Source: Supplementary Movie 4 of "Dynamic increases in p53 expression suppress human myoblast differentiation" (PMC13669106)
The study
The authors follow the transcription factor p53 over time in single immortalized human skeletal myoblasts (clonal line M007) switched to low-growth-factor differentiation medium, and compare it with what each cell goes on to do.

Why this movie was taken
It shows the p53 reporter when p53 is perturbed by a drug. Cells express p53 fused to the yellow fluorescent protein Venus (shown yellow-green; brightness reports p53-Venus level). At the start they were put in differentiation medium (2% horse serum) with 15 µM Nutlin-3, a small molecule that blocks the binding of MDM2 to p53. Single panel, widefield, 20x objective, Venus channel only; the matching brightfield is a separate movie. Frames every 5 min according to the legend; printed clock 0h 0m to 49h 50m. Scale bar 100 µm.

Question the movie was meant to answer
How does p53-Venus signal behave over time in individual cells under this treatment, and does it differ between cells?

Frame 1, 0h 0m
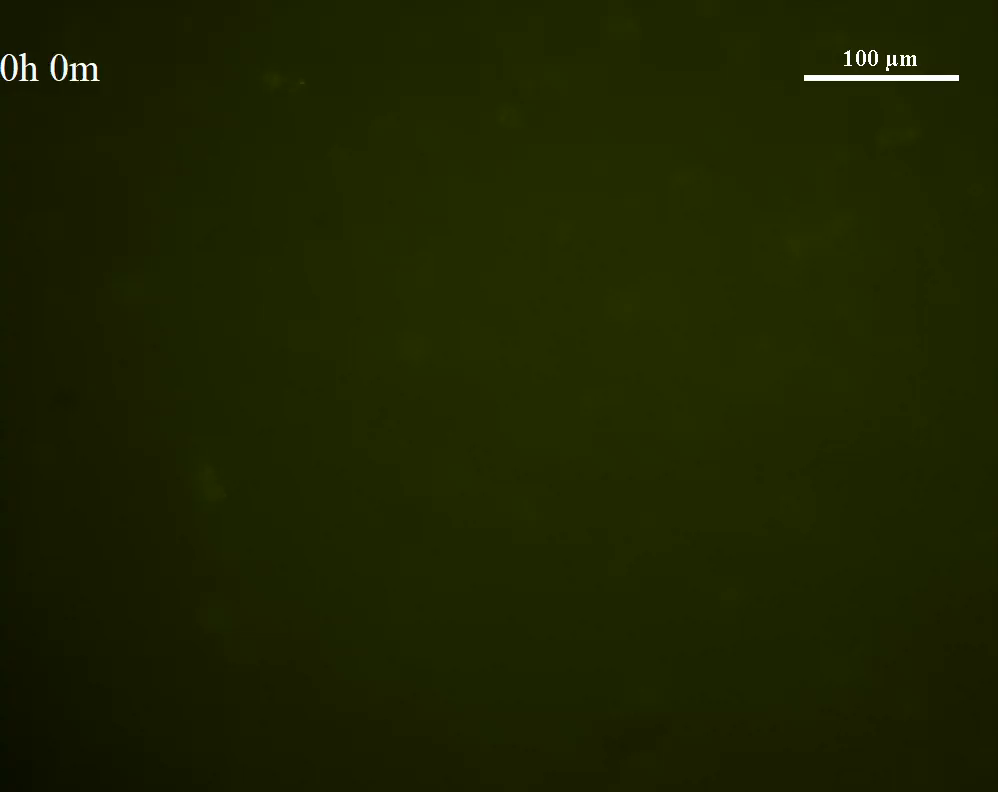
These are human skeletal myoblasts, muscle precursor cells that divide while growth factors are plentiful and, once these are withdrawn, can leave the cell cycle and fuse into multinucleated myotubes. Each cell carries p53 fused to Venus, so brightness reports the balance between making and destroying the fusion protein. In other unstressed cells p53 is made continuously but lasts only minutes to tens of minutes, because MDM2 ubiquitinates it for the proteasome and also masks its transactivation domain. p53 in turn switches on the MDM2 gene, a negative feedback loop that can produce pulses after DNA damage. Nutlin-3 occupies the p53-binding pocket of MDM2, so p53 should accumulate without needing DNA damage, while the MDM2 it induces can restrain it less well. The experiment asks how far and how evenly p53 rises in cells that are also receiving a differentiation cue.

At the moment of the switch, the cells hold little p53-Venus: only a few faint, nucleus-sized patches stand out, and most cells cannot be told from the diffuse haze, probably medium and cell autofluorescence under uneven illumination. That fits rapid p53 turnover before the drug has had time to act, though weak reporter expression in some cells would look the same.

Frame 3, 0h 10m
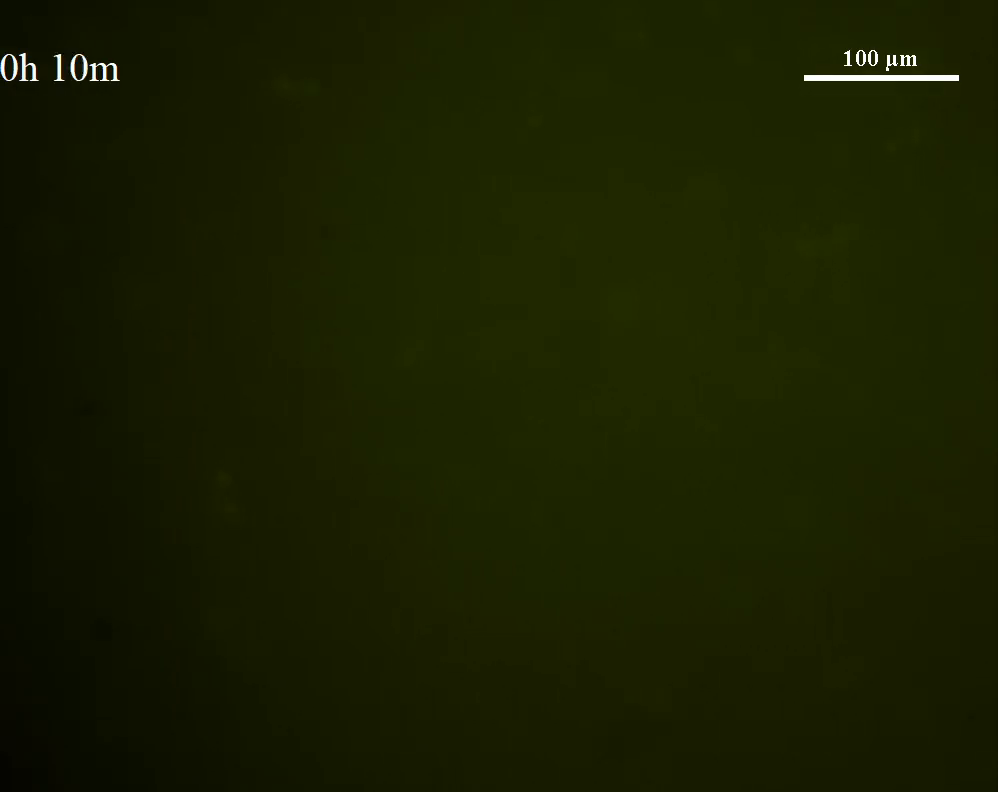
The myoblasts show no detectable p53-Venus accumulation in the first ten minutes: no new nucleus brightens above the haze, and the faint patches present at the start, about a dozen, weaken to roughly seven. The haze itself drops in a single step within the first five minutes, most of all toward one side of the field, and then stays level. A step shared by cells and empty areas points to a change in illumination or stray light. Gradual bleaching would not stop after one frame, and the step does not show p53 being destroyed.

A lag is expected even if Nutlin-3 is already entering the cells. Blocking MDM2 slows p53 destruction but does not directly speed its synthesis, so the pool can grow only as fast as new fusion protein is translated, and each new Venus must also fold and mature before it fluoresces. In other cell types, p53 usually builds up over tens of minutes to hours after Nutlin-3. These frames therefore cannot yet separate responding cells from non-responding ones.

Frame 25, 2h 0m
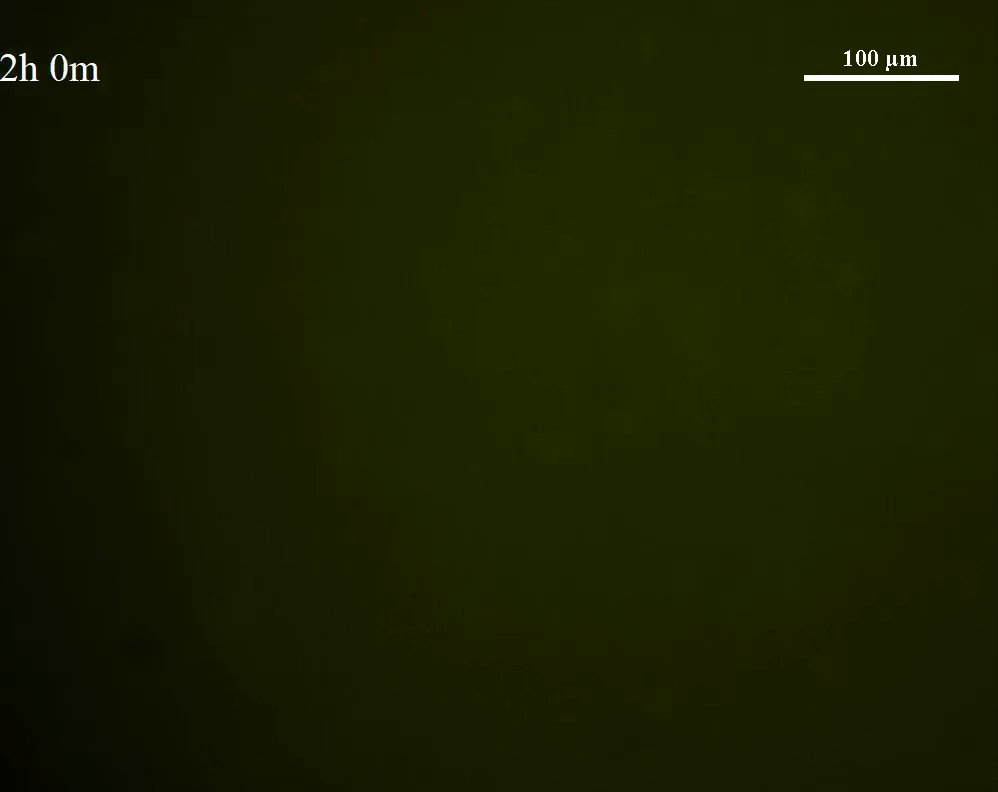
The myoblasts still show no p53-Venus build-up two hours into the treatment, and most of the faint patches seen at the start have sunk into the haze. About five remain near the limit of detection, and none brightens steadily. A drug-free companion culture begins with a similar number of patches and also loses many within three hours, so this early fading is probably not a Nutlin-3 effect. It could be p53 left over from growth conditions or handling being cleared, bleaching of autofluorescent material, or cells leaving focus.

In many other cell types, blocking MDM2 with Nutlin-3 raises p53 within about two hours, and Venus matures quickly, so translation and maturation alone now explain the lag less well. Probably the fusion protein is made slowly in these cells, so that even a stabilized pool takes hours to rise above background. A modest early rise hidden by the autofluorescence and display scaling is equally possible, so the absence of signal does not show that p53 is unresponsive. No difference between cells can be read yet.

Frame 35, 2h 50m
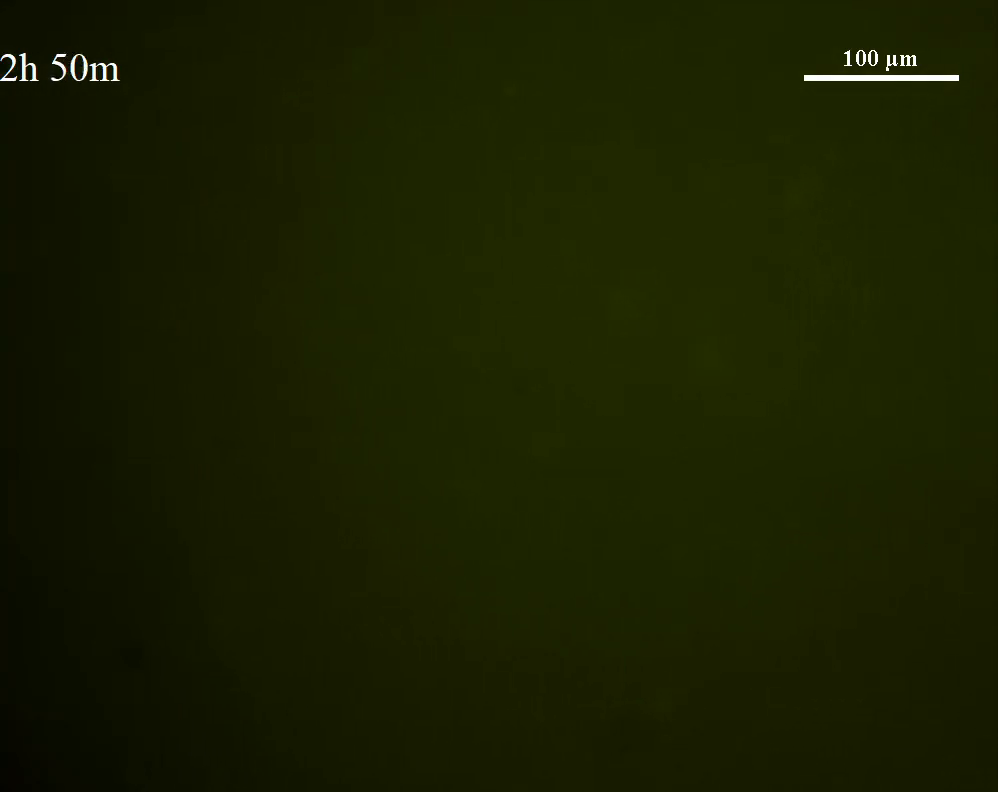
The myoblasts still show no p53-Venus rise that can be told from background at nearly three hours: about five faint patches sit at the detection limit, and no nucleus brightens steadily. The whole field lightens abruptly at 2h 10m, stays level for about half an hour, and drops back by 2h 45m, each change taking one five-minute frame. Cells and empty areas change alike, and the drug-free companion culture shows almost the same step at the same clock times, so this is illumination or stray light and not a synchronized p53 pulse.

Each further hour without a rise makes a large, fast accumulation of the fusion protein less likely in these cells. Slow synthesis of p53-Venus, or a small rise hidden under the haze, remain the likeliest explanations, and these frames cannot separate them or show whether Nutlin-3 has engaged MDM2.

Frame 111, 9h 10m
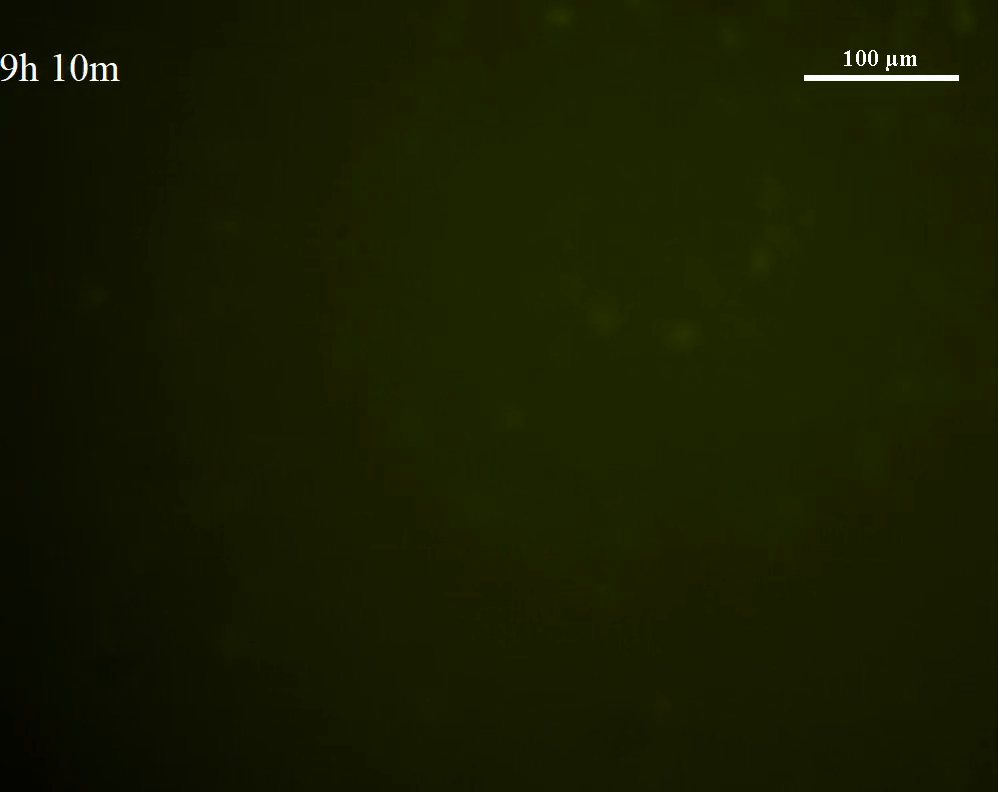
A subset of the myoblasts is now accumulating p53-Venus, slowly and unevenly. Two neighbouring cells near the middle of the field emerge from the haze by about four to five hours and stay visible, roughly doubling in contrast by nine. A small group beside them and scattered cells toward the edges join later, mostly after seven hours, so that about 16 cells now stand out instead of about five. The haze stays level or dims slightly meanwhile, so brighter illumination is unlikely, though sharper focus could contribute. The central pair probably matches faint patches present at 2h 50m.

Such a gradual climb fits slow synthesis into a pool that MDM2 no longer clears efficiently, and the persistence looks more like a sustained rise than a pulse. The differentiation cue alone is a weaker explanation, since the drug-free companion culture shows no such increase by this time, although that is only one other field. Differences in onset may reflect reporter expression, cell-cycle stage or MDM2 level, but uneven illumination makes brightness comparisons across the field unreliable.

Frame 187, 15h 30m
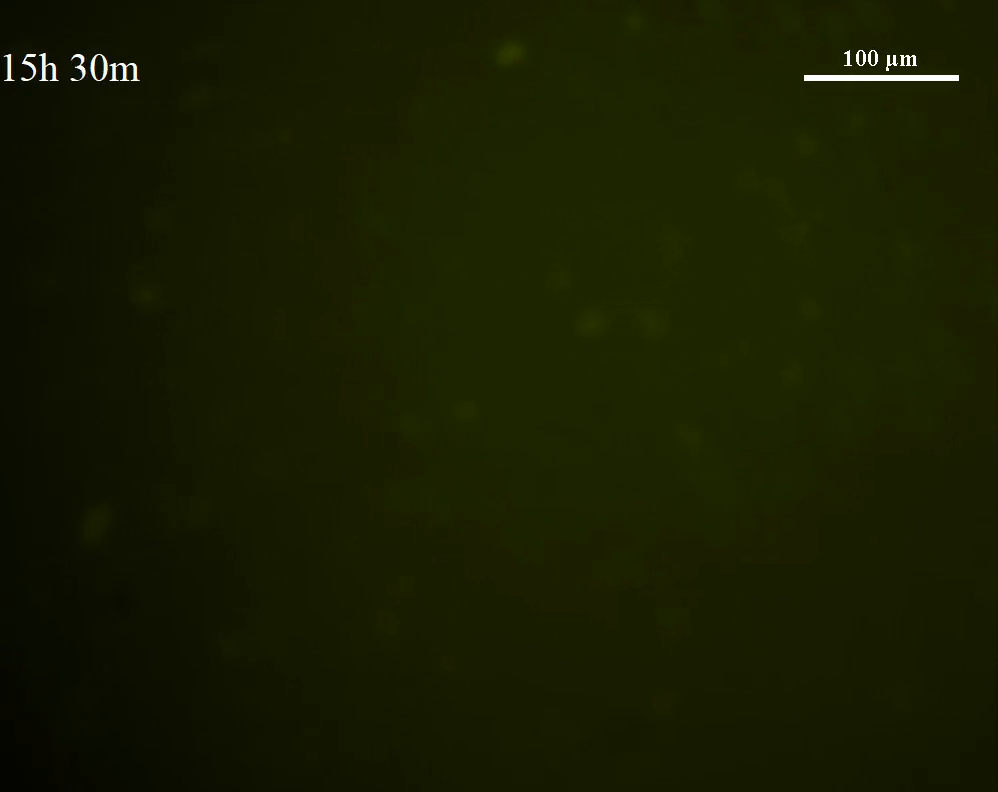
More myoblasts are now accumulating p53-Venus, each on its own schedule. A few visible cells at 9h 10m become roughly twenty, while the haze stays about level, so a field-wide change in illumination does not explain the increase. One migrating cell near the field's edge brightens gradually to become the most distinct; another, in the dimmest region, emerges only after about 12-13 hours and strengthens over the next two. The central pair instead holds roughly steady, drawing together by 11 hours and then separating again, so this was contact or passing, not fusion.

The pair's level is probably a new steady state, in which synthesis is balanced by the slower clearance left when MDM2 is blocked. No tracked cell shows a clear rise and fall, supporting a sustained response over DNA-damage-like pulses. Late onset, hours after drug addition, suggests that cell state or reporter synthesis, not just drug entry, sets the timing. Brightness reports p53 amount, not its activity; any p21-driven cell-cycle arrest is invisible here.

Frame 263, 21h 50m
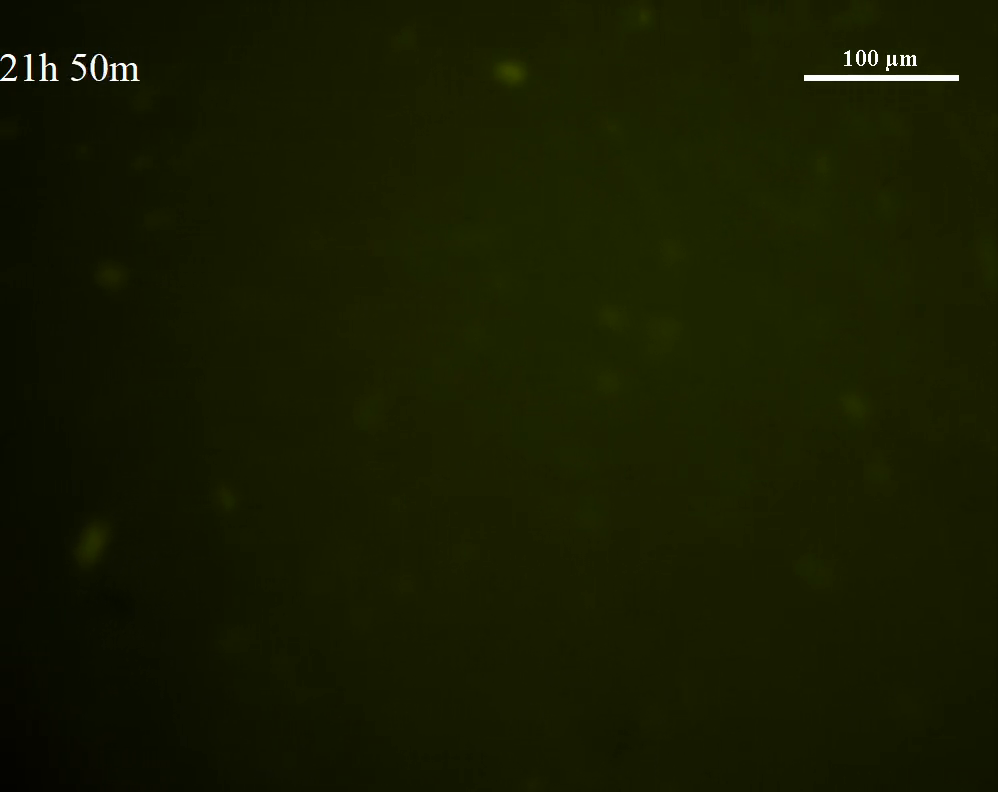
The myoblasts are diverging: some keep accumulating p53-Venus, others slip back, and one small cell abruptly contracts. The elongated cell in the dimmest region gains about 2.5-fold in total signal over this interval, and the brightest edge cell about 1.8-fold. The number of visible cells changes little, but those already visible become more distinct. The haze dims slightly, so illumination does not explain these gains, though focus could sharpen a cell.

Near the elongated cell, a smaller one is a broad, faint patch from about 18 hours. Between 19h 50m and 19h 55m it shrinks to a spot roughly half as wide and about three times brighter, then partly broadens again by 20h 45m and persists. Synthesis could hardly act that fast, so contraction or rounding has probably concentrated protein already there. Brief mitotic rounding, detachment or the start of death could each do this; no second cell separates from it.

The central pair declines modestly, one member by about a quarter and the other less. Its p53 pool may be shrinking through induced MDM2, falling Nutlin-3 activity or reduced synthesis, but cell flattening or focus drift could look the same. With the drug shared by all cells, the opposite trends suggest that synthesis and residual degradation differ from cell to cell.

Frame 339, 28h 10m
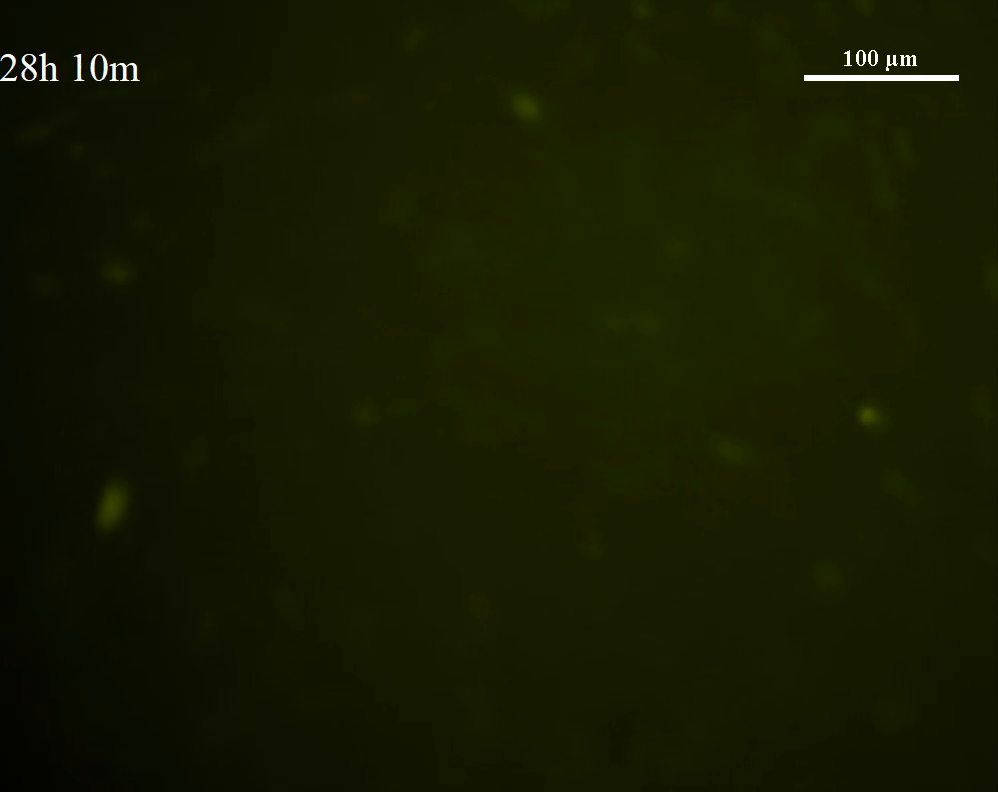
More myoblasts are now accumulating p53-Venus: about 50 stand out by 28h 10m against about 30 at 21h 50m, while the haze dims slightly. The elongated cell gains roughly another 55% in total signal. A cell below the central pair nearly doubles while migrating about 80 µm, so rising p53-Venus does not immobilize it. The brightest edge cell moves inward and holds nearly the same total. The central pair stays faint but separate.

Two cells instead change abruptly. The small neighbour of the elongated cell keeps its signal until about 25h 45m and then loses well over half of it within ten minutes. Its gradual course beforehand and its earlier sudden contraction argue against ordinary p53 degradation; the contracted cell may have lost membrane integrity and released soluble fusion protein, though leaving focus is possible. Toward the opposite edge, a second cell contracts between 27h 30m and 27h 40m. Its peak brightness more than triples while its total signal rises only about 13%, so existing p53-Venus is being packed into a smaller, thicker body and not newly made. It briefly looks two-lobed at 27h 45m and becomes one compact body again, without two daughters separating. Early apoptosis or detachment is likelier than division, but this channel cannot decide.

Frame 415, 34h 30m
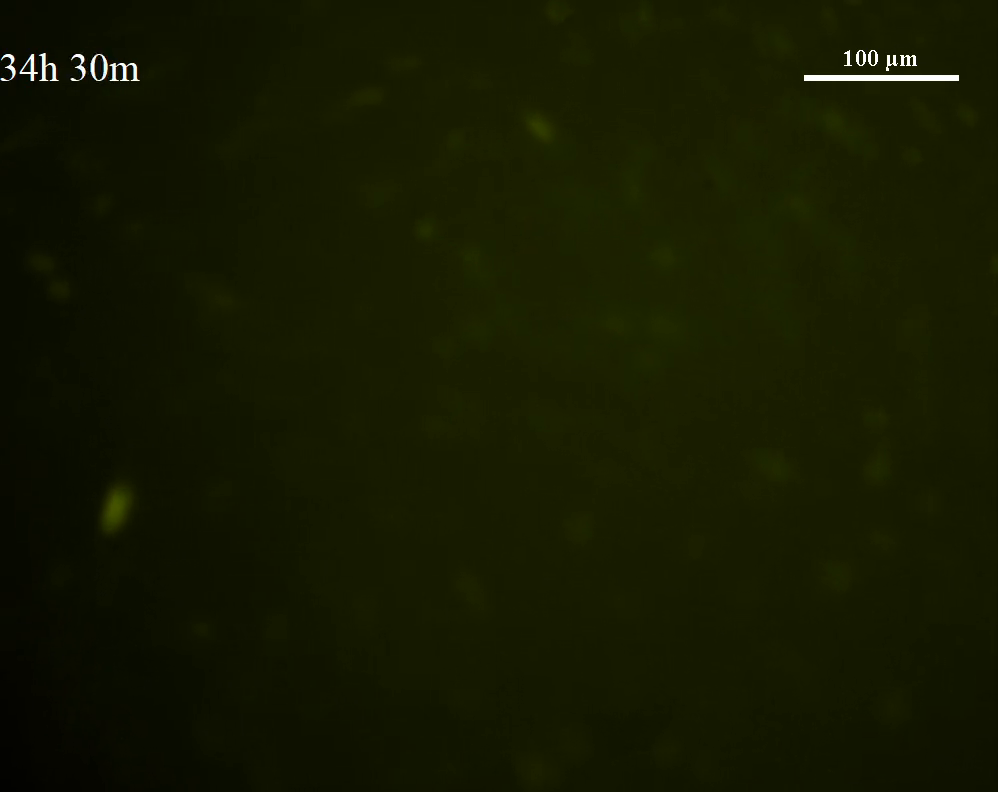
The myoblasts keep joining the response: visible p53-Venus cells rise from about 50 to just over 60, and those standing out strongly increase further. The elongated cell continues to climb, gaining about a third in total signal, now more than 20 hours after emerging, while staying within a small area. Its synthesis still slightly exceeds clearance; the high level might suit p21-driven arrest, but this channel cannot show that. The edge cell holds its level, and the central pair stays faint but visible against the dimming haze.

The contracted cell near the opposite edge behaves differently. It broadens a little, keeps its signal level for over three hours, then loses about two thirds of it between 31h 10m and 31h 15m, leaving a faint body in the same place. A second compact body near the field's edge does the same between 33h 0m and 33h 15m. Such synchronous loss throughout one body, with steady neighbours, is too fast for ordinary turnover. In dying cancer cells, a soluble fluorescent probe is released suddenly when the membrane fails after caspase activation (PMC5253725), so secondary necrosis is my leading guess. Neither remnant re-spreads.

Meanwhile a cell above the central group shortens into a small, distinct body within the last hour, either rounding up or gaining p53.

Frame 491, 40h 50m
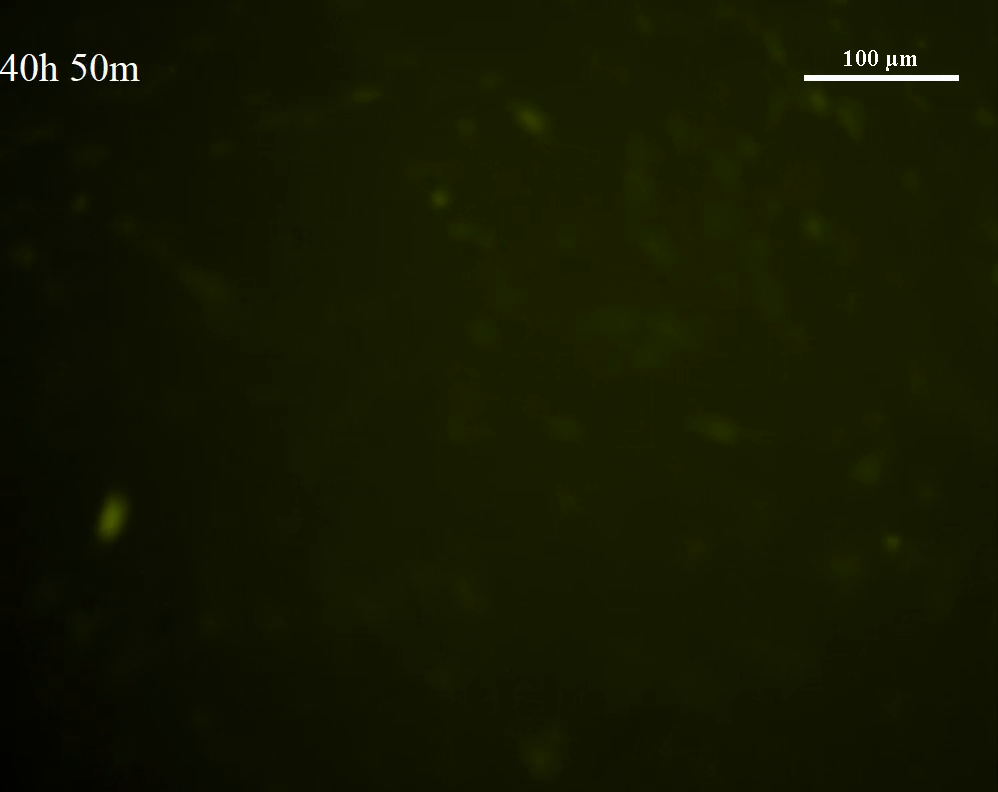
The elongated myoblast reaches a plateau of p53-Venus, now about 28 hours after emerging. Its total signal peaks near 37 hours and then stays within about 10%, while the cell shifts back and forth by up to about 20 µm. Synthesis and residual clearance now balance, so the long climb has ended. Around it recruitment continues more slowly, from just over 60 visible cells to just over 70. A spindle-shaped cell on the far side of the field stays motile, migrating inward and becoming clearer after about 38 hours, so detectable p53-Venus does not by itself halt movement.

Elsewhere, signal becomes concentrated in very small bodies. One appears within about ten minutes, by 37h 0m, where no distinct cell was visible, and persists for nearly four hours. Another cell, small and distinct at 34h 30m, broadens and then condenses between 38h 45m and 39h 45m. The first lasts too long for ordinary mitotic rounding and may be a contracted dying cell or a fragment drifting in. The second could be rounding, shrinking or gaining p53. Shrinkage can brighten a cell without new p53, so neither shows p53 driving death.

